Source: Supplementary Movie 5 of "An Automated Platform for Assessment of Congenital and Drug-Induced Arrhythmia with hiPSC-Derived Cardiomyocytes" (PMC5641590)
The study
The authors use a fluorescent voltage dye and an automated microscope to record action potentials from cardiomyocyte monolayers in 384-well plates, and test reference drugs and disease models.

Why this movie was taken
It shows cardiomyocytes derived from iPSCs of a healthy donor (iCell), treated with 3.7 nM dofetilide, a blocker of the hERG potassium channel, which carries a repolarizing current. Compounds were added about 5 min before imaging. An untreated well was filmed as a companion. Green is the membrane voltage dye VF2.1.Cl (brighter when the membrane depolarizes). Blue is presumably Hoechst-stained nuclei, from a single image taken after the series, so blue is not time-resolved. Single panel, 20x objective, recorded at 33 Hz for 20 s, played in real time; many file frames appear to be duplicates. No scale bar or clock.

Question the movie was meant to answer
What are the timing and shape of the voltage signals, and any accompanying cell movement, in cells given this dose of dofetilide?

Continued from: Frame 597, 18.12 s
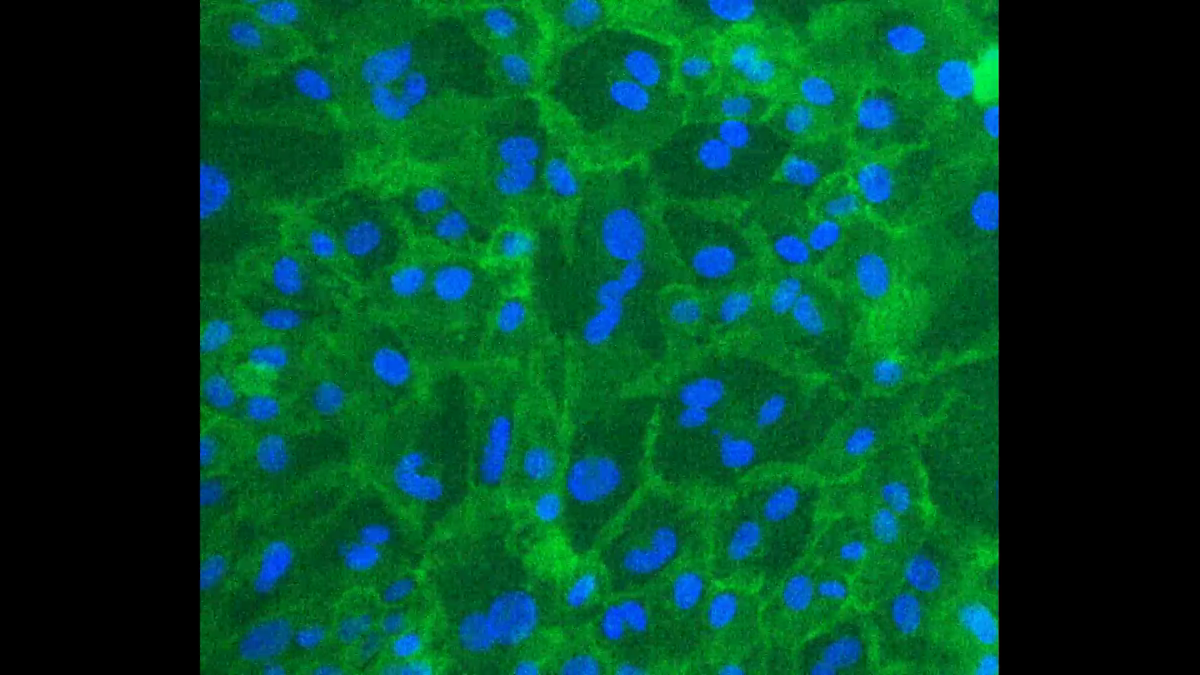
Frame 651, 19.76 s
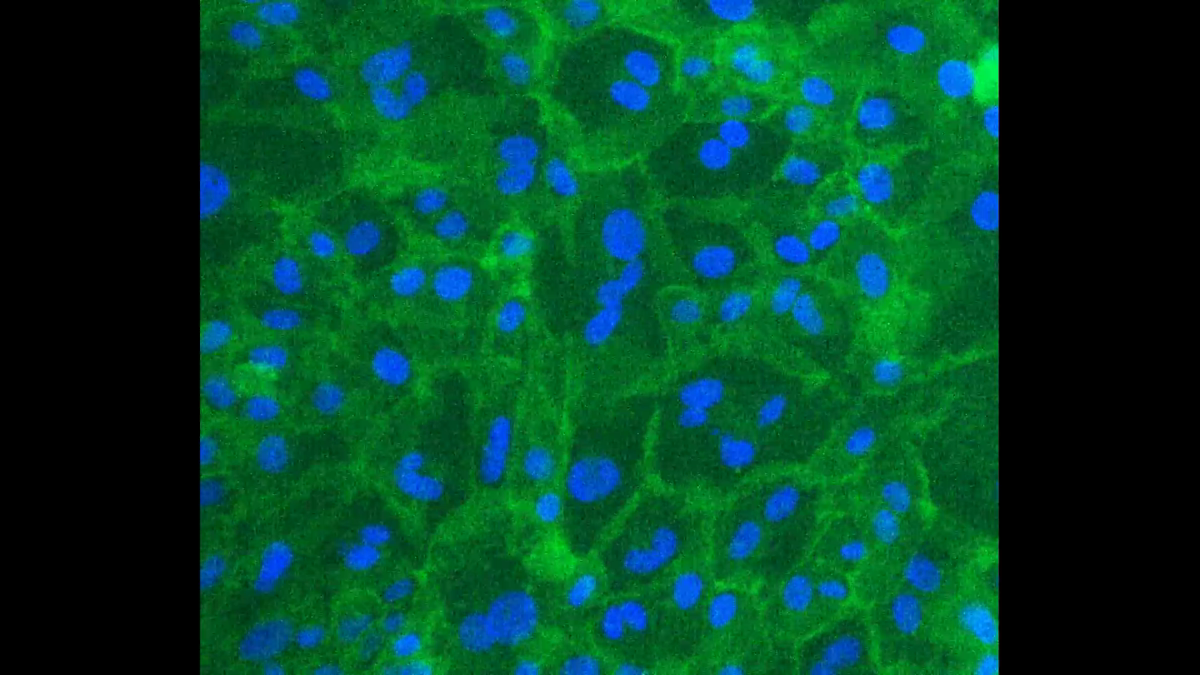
The sheet does not return to diastole; it wavers on a falling plateau through repeated early afterdepolarizations. VF2.1.Cl settles near 50% of the upstroke's height by 18.2 s and rises slightly near 18.4 s. It then shows a small peak of 54% near 18.78 s, dips to 38%, and rebounds to 63% near 19.27 s. It falls to about 25% by 19.70 s and is still there at 19.76 s, well above the diastolic floor. Every region follows the same swings.

The rebounds come about half a second apart, and the deeper the preceding dip, the larger the rebound. That pattern fits calcium channels recovering more fully at more negative voltage and then reopening, while hERG current weakened by dofetilide cannot finish the job. This beat is already less stable than the two before it, which held smooth plateaus for about 4 s. Its short preceding rest may contribute.

Borders stay nearly still after relaxation from the upstroke, so these rebounds cause no clear contraction.

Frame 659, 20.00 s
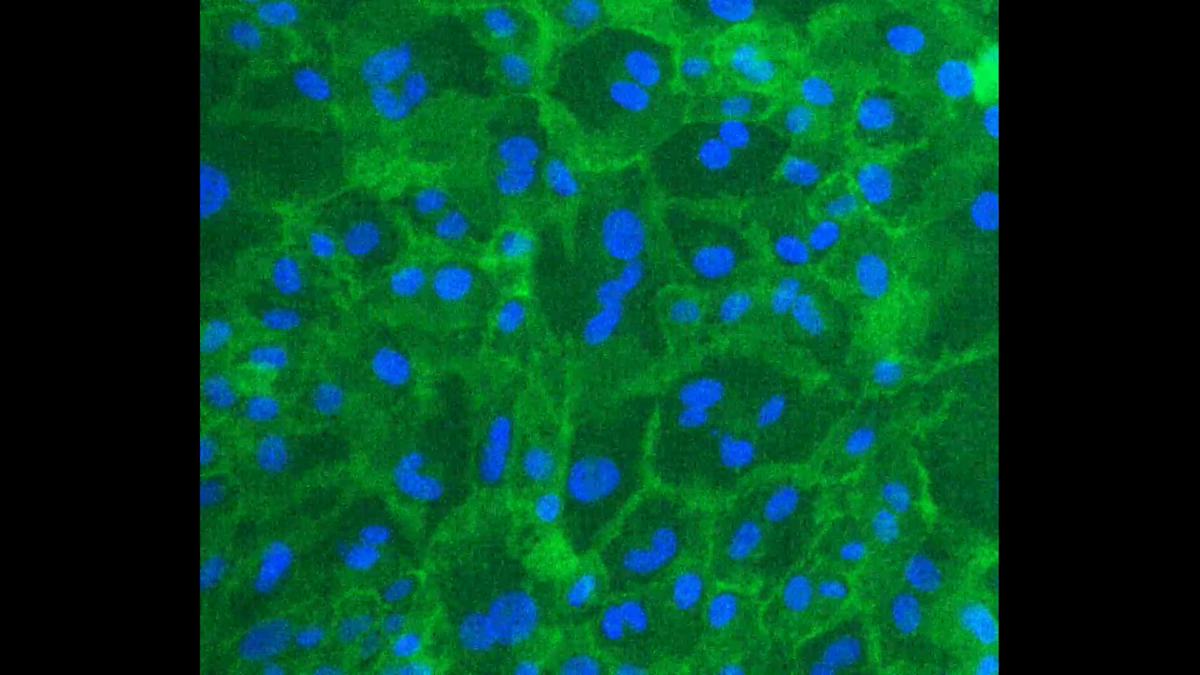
The sheet ends the recording in another large early afterdepolarization. VF2.1.Cl jumps from about 26% of a full upstroke's height at 19.76 s to about 78% by 19.88 s along borders, in thick patches and across broad cells, then falls back to about 58% by 20.00 s. The static nuclei do not brighten to match. The membranes had not reached their diastolic level beforehand and the peak stays below a full upstroke, so this is a rebound within the action potential that began near 17.78 s rather than a new beat.

It closely resembles the rebound near 10.15 s, which also took off from about a quarter of the upstroke's height and reached about 80%. Take-off voltage therefore seems to set how strongly the membrane rebounds, probably through how many calcium and perhaps sodium channels have recovered.

Borders shift by no more than a few percent of a nuclear diameter, so contraction is again slight. This action potential has lasted 2.2 s without repolarizing under dofetilide when the recording stops.

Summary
These iPSC-derived cardiomyocytes form a confluent, well-coupled, spontaneously active sheet. Under 3.7 nM dofetilide they fire slowly, and each action potential hangs on a plateau for seconds before the sheet repolarizes through repeated early afterdepolarizations.

Recording starts on a plateau that ends at about 4.2 s, after rebounds near 2.98 and 3.5 s. The sheet rests for about 0.8 s and fires near 5.08 s. It then holds a plateau at about half the upstroke's height, rebounds near 9.6, 10.15 and 10.7 s, and reaches diastole by about 11.4 s. The next full beat, near 12.25 s, holds its plateau until about 16.6 s, rebounds near 17.08 s and repolarizes almost completely by 17.69 s. A nearly full upstroke follows at once, near 17.78 s. Its plateau is unstable, with rebounds near 18.8, 19.3 and 19.9 s, and the recording ends before it repolarizes.

The sheet contracts with the upstrokes near 5.08, 12.25 and 17.78 s, then relaxes within about half a second although the membrane stays depolarized.

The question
The movie answers this well. Measured to 90% repolarization, the two complete action potentials last about 6.1 and 5.4 s, against 0.61 s in the untreated well. Nearly full upstrokes are about 7.2 and 5.5 s apart, against a regular 1.6 s. Upstroke height is similar in both wells, about 14% of the resting signal. The waveform is a fast rise, a partial fall over about 0.5 s, a long flat plateau, then oscillations before the final fall; the third beat skips most of the flat phase.

Movement follows the first two upstrokes by about 0.2 s, with border shifts of up to a fifth of a nuclear diameter. It is weaker after the third upstroke and slight or absent after the early afterdepolarizations.

hERG block is the likely cause. Dofetilide half-blocks hERG near 3 nM, and in iCell cardiomyocytes it lengthened action potentials, with early afterdepolarizations at 10 to 100 nM (PMC5573420). In the companion wells, 11 nM gives frequent, irregular peaks and 100 nM gives small, regular oscillations every 0.63 s, so higher doses shift the pattern further. One well per dose cannot show how variable this is.

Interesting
First, the lower the take-off, the larger the rebound. Take-off at about 45% of the upstroke's height gives a rise of less than 10%, at 40% about 15%, at 25% about 50%, and at 8% a nearly full upstroke. Recovery of L-type calcium channels, joined by sodium channels at more negative voltages, could explain this. The pattern is clear here, the channels are a guess. Low doses of nifedipine or tetrodotoxin with fast voltage imaging would separate them.

Second, voltage and contraction come apart. The cells relax while still depolarized, and rebounds half the size of an upstroke barely move them. Calcium may be cleared during the plateau and the stores not yet releasable, or the rebounds may admit too little calcium. In other hiPSC-cardiomyocyte clusters, hERG block did give aftercontractions (PMC3396384). Simultaneous calcium and voltage imaging would help.

Third, dim, flat cells follow every plateau and rebound, with a rise of about 7 to 9% against 17% in bright areas. They could be thin, coupled cardiomyocytes, or non-myocytes lit partly by scattered light from neighbours. Confidence in their identity is low. Troponin, vimentin and connexin-43 staining plus confocal voltage recording would test this.

